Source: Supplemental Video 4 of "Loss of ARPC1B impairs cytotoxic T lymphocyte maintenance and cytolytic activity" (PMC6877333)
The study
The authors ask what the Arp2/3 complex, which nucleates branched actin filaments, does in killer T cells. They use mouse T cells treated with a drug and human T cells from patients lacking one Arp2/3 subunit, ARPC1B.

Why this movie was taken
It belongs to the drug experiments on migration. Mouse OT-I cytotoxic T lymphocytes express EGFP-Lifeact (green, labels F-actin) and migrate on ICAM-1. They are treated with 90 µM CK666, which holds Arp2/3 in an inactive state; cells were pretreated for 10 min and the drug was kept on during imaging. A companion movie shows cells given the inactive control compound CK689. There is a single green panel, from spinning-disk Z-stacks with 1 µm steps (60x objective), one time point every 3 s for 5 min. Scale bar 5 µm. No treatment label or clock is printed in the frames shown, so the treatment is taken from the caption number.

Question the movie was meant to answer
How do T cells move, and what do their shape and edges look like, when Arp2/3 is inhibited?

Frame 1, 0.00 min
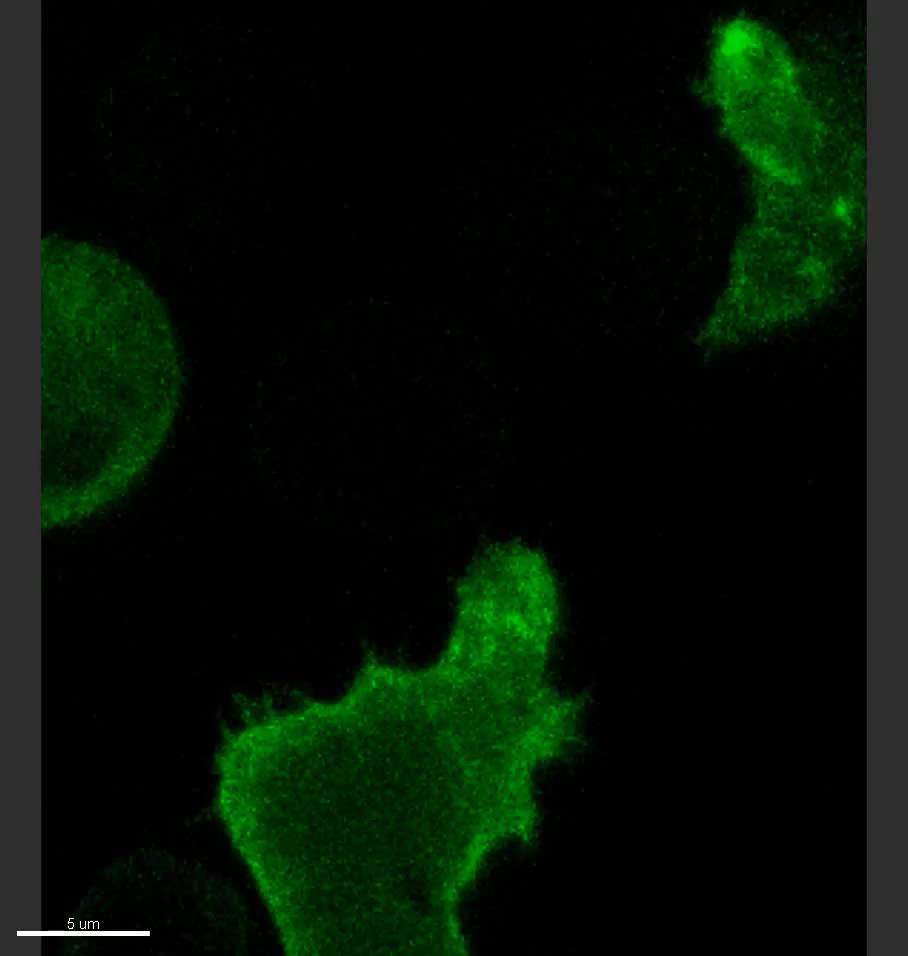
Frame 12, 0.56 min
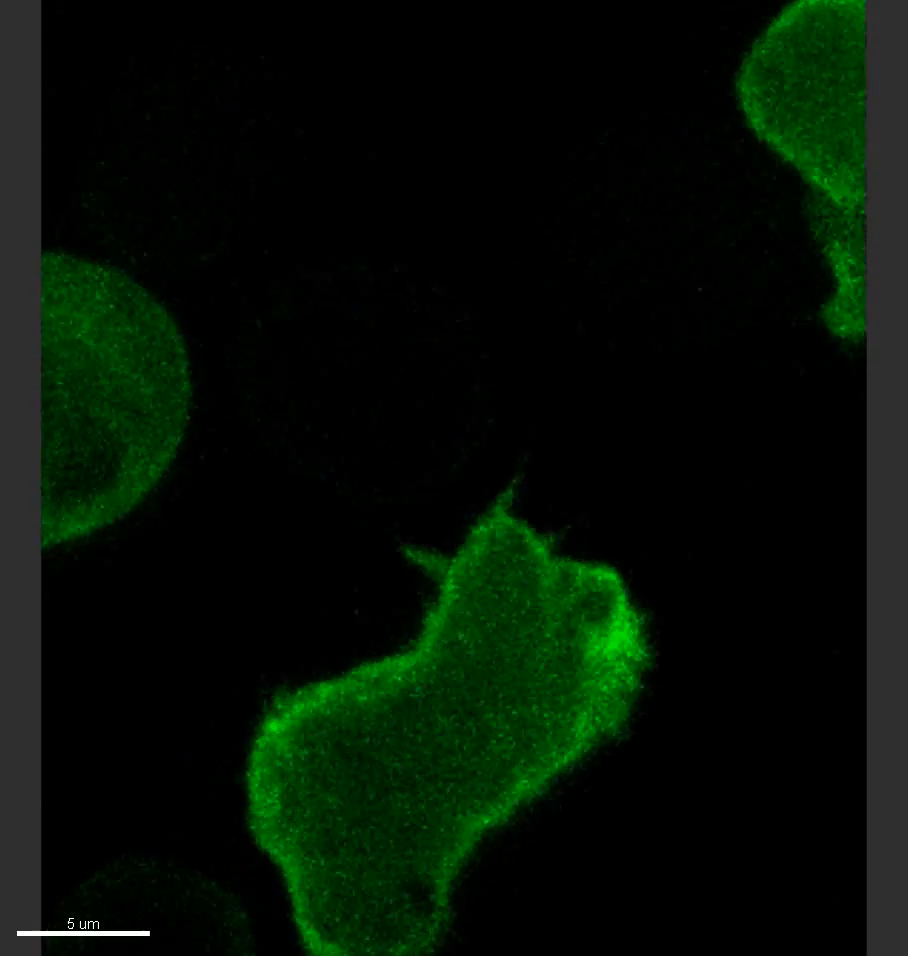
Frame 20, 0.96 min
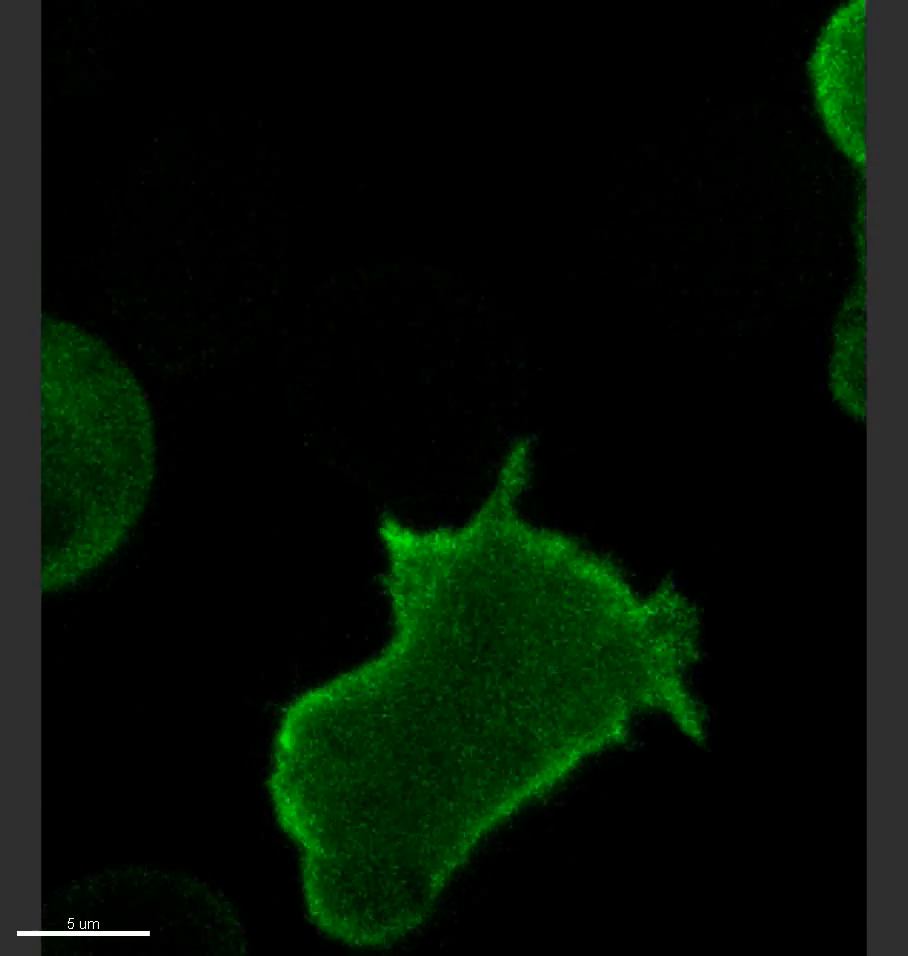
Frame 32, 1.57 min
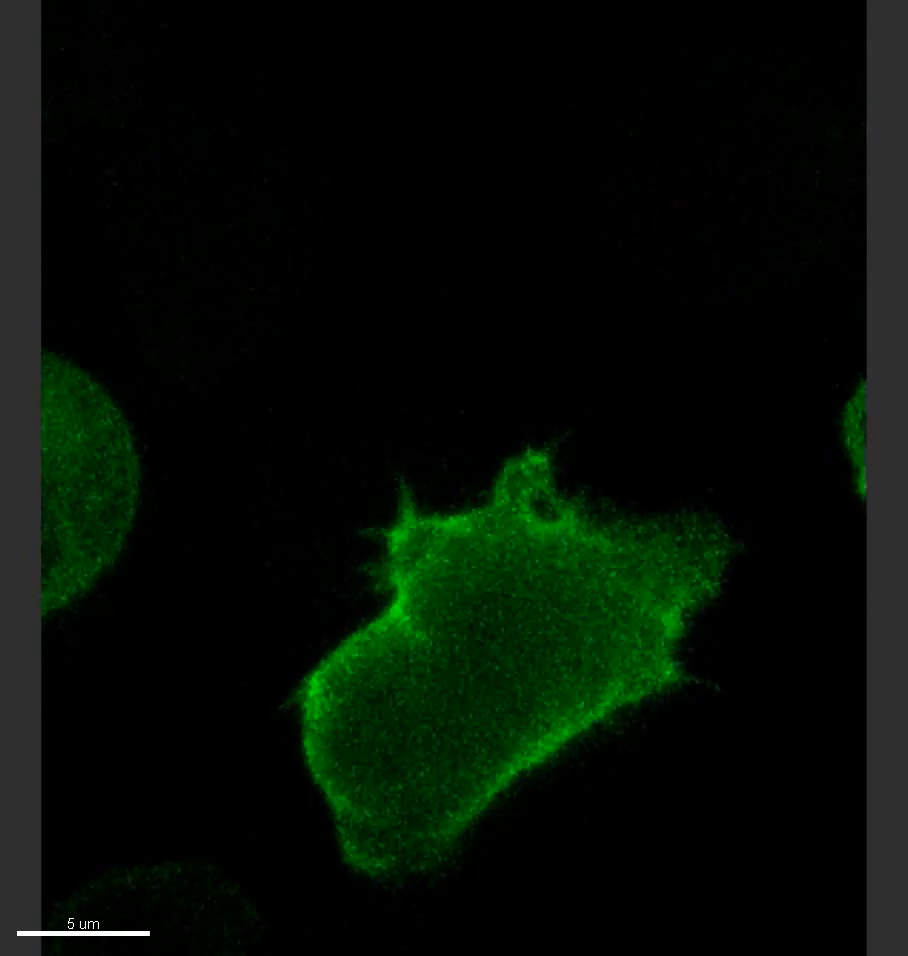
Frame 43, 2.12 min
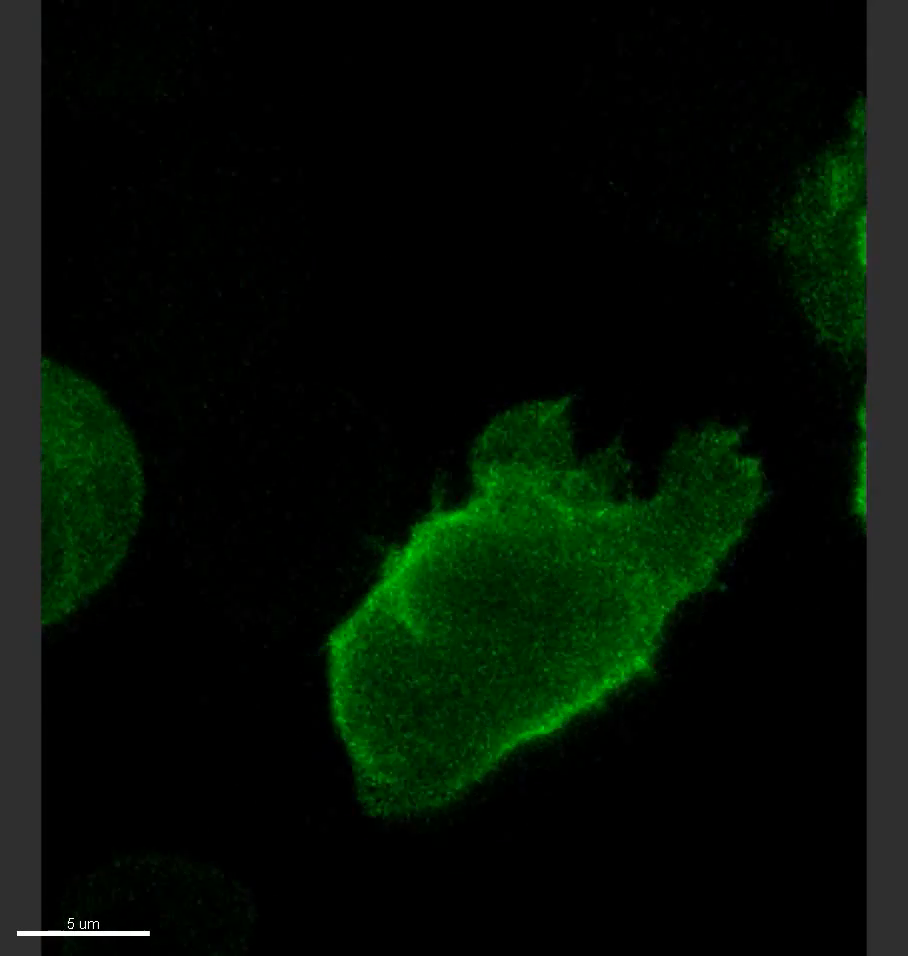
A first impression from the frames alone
A waist stays almost fixed relative to the substrate while the cell body passes it, then persists as an internal F-actin streak. Seen: the notch between the lobe and the shoulder stays within roughly 2 µm of one place from about 0.5 to 1.5 min. An internal Lifeact streak then sits near the same place from about 1.67 to 2.53 min, while the rear moves up by several µm. The notes treated it only as a cortical fold. Known: crawling lymphocytes can show constrictions that stay still relative to the substrate as the cell moves through them. Inference: this may be an adhesion-anchored or contractile half-ring that squeezes the body and nucleus forward and survives Arp2/3 inhibition. A passive fold left where the membrane is stuck would look similar.

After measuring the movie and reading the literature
A body crease stays put as cell passes
In one crawling killer T cell treated with an actin-branching inhibitor, a dent in its side and the short actin line that follows it hold nearly the same place along the path while the body moves past; one control cell shows a similar but looser pattern, and what holds the dent is unknown.

What decides the mechanism could not be tested: there is no membrane, adhesion, myosin or DNA label and no Z-stack. The count is one crease in one cell treated with the Arp2/3 inhibitor CK666.

What is seen is solid. This killer T cell crawls up and right on ICAM-1 with a crease on its left side, between a front lobe and the older body. Along the path the crease stays at 7.4-7.9 µm on a fixed axis in frames 1-29, though it moves outward sideways by nearly 3 µm. A short actin streak then grows inward from it. Its tip varies by about 0.2 µm in frames 32-46 and 0.4-0.6 µm in frames 31-53, while over frames 32-52 the rear advances 3.6 µm and the front 4.1 µm. The darkest interior, possibly the nucleus, passes the site. Stillness is relative to the image: the only drift reference is good to about 0.6 µm in one direction. Nor is the streak uniquely still: 10 of 41 edge windows moved less than one of its own templates.

Does the site squeeze the body? I cannot tell. Before frame 31 the crease becomes shallower and the chord longer. But most of the dark interior passes later, and then the gap between streak and opposite flank narrows from 6.8 to 5.0 µm. The body just behind narrows as much or more, so a tapering rear explains it too. The streak resembles right-flank cortex in brightness but is 1.1-1.5 times the neighbouring shoulder.

One CK689 control cell has two creases. One moves 1.2 µm while the centroid moves 2.9 µm, with the rear almost still. The other turns into an internal streak that shifts about 1.1 µm while the rear moves 4.6 µm. This is a looser version, followed with lower correlation, and the ridge filter was unstable there. It suggests, but does not show, that Arp2/3 inhibition is not required. Videos 2 and 6 gave no test.

A faint neighbour also reaches the crease as the streak forms. It did not make the crease but may have closed it.

My best reading, about even odds, is ordinary amoeboid crawling with a lagging crease that folds in. The source paper plots speed only for this experiment, and describes lost lamellipodia and blebs. The nearest paper I opened shows substrate-fixed side projections in crawling Dictyostelium. What is left as new is an inward crease and streak in one CK666-treated T cell: a modest case of a known kind.

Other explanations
1) Contractile or anchored half-ring squeezing the body and nucleus forward (first reader), about 0.25. For: gap narrows while the dark interior passes; the dark zone is indented there in frames 31-46; streak brighter than the adjacent shoulder. Against: the notch became shallower and its chord longer before frame 31, that is, before most of the dark interior passed; narrowing is no stronger than just behind; no excess over right-flank cortex. My earlier argument that widening refutes squeezing does not cover the streak phase.
2) Contact with a dim neighbouring cell, about 0.18 as cause of the streak. For: it touches the front-left flank from about frame 18; signal outside the notch rises 0.1 (frame 19), 0.6 (31), 1.4 (43), matching streak onset. Against: notch-side signal stayed low (0.1-0.4) in frames 3-27, when the notch was already there; it may hold or close the crease, not make it. Outside signal may include glow from the bright cell.
3) Upper-surface fold or separate internal bundle, about 0.05. Continuity with the notch speaks against the bundle; height is unknown.
4) Drift or display artefact, about 0.02: other features of the same cell move by 2-4 µm, but the drift check is coarse.

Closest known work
PMC3770602 (opened in passages), nearest: lateral projections on crawling Dictyostelium stay still on the substratum while the cell advances. Same: a flank feature fixed to the substrate. Left as new: an inward crease and streak, in a mouse CTL, under CK666.
PMC2276041 (passages): cites neutrophil constriction rings caused by narrow pores and T cells squeezing through gaps. Differs: external confinement; here a flat surface.
PMC4796365 (passages): Arp2/3 actin around the nucleus helps dendritic cells pass constrictions; CK666 reduces passage. Differs: imposed constriction.
PMC12307229 (passages): central actin pool in compressed leukocytes. Differs: here a cortex-linked side streak.
PMC7028084 (opening text and keyword search): Arp3-knockdown CTLs bleb and slow; no match for constriction, neck, waist, stationary.
Classic lymphocyte constriction-wave reports, recalled only, were not found.

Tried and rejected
Hull-defect and curvature notch tracking jumped to another crease, so hand-read positions were used. First tracking script crashed after three tracks. Control segmentation: bounding boxes merged a neighbour before frame 42; one rerun picked background in frames 36-52; the corrected run is a check, with pixels left of x=225 excluded before frame 42, which may bias early centroids and makes the 40-to-54 centroid figure approximate (42-54 gives 4.8 µm). Reading streak-base brightness (about 160) as recruitment was rejected: base and cortex overlap there. Withdrawn from the first version: that the streak is no brighter than ordinary cortex, that waist widening counts against squeezing during passage, that the control settles the drug question, and that the drift reference proves sub-micron stillness.

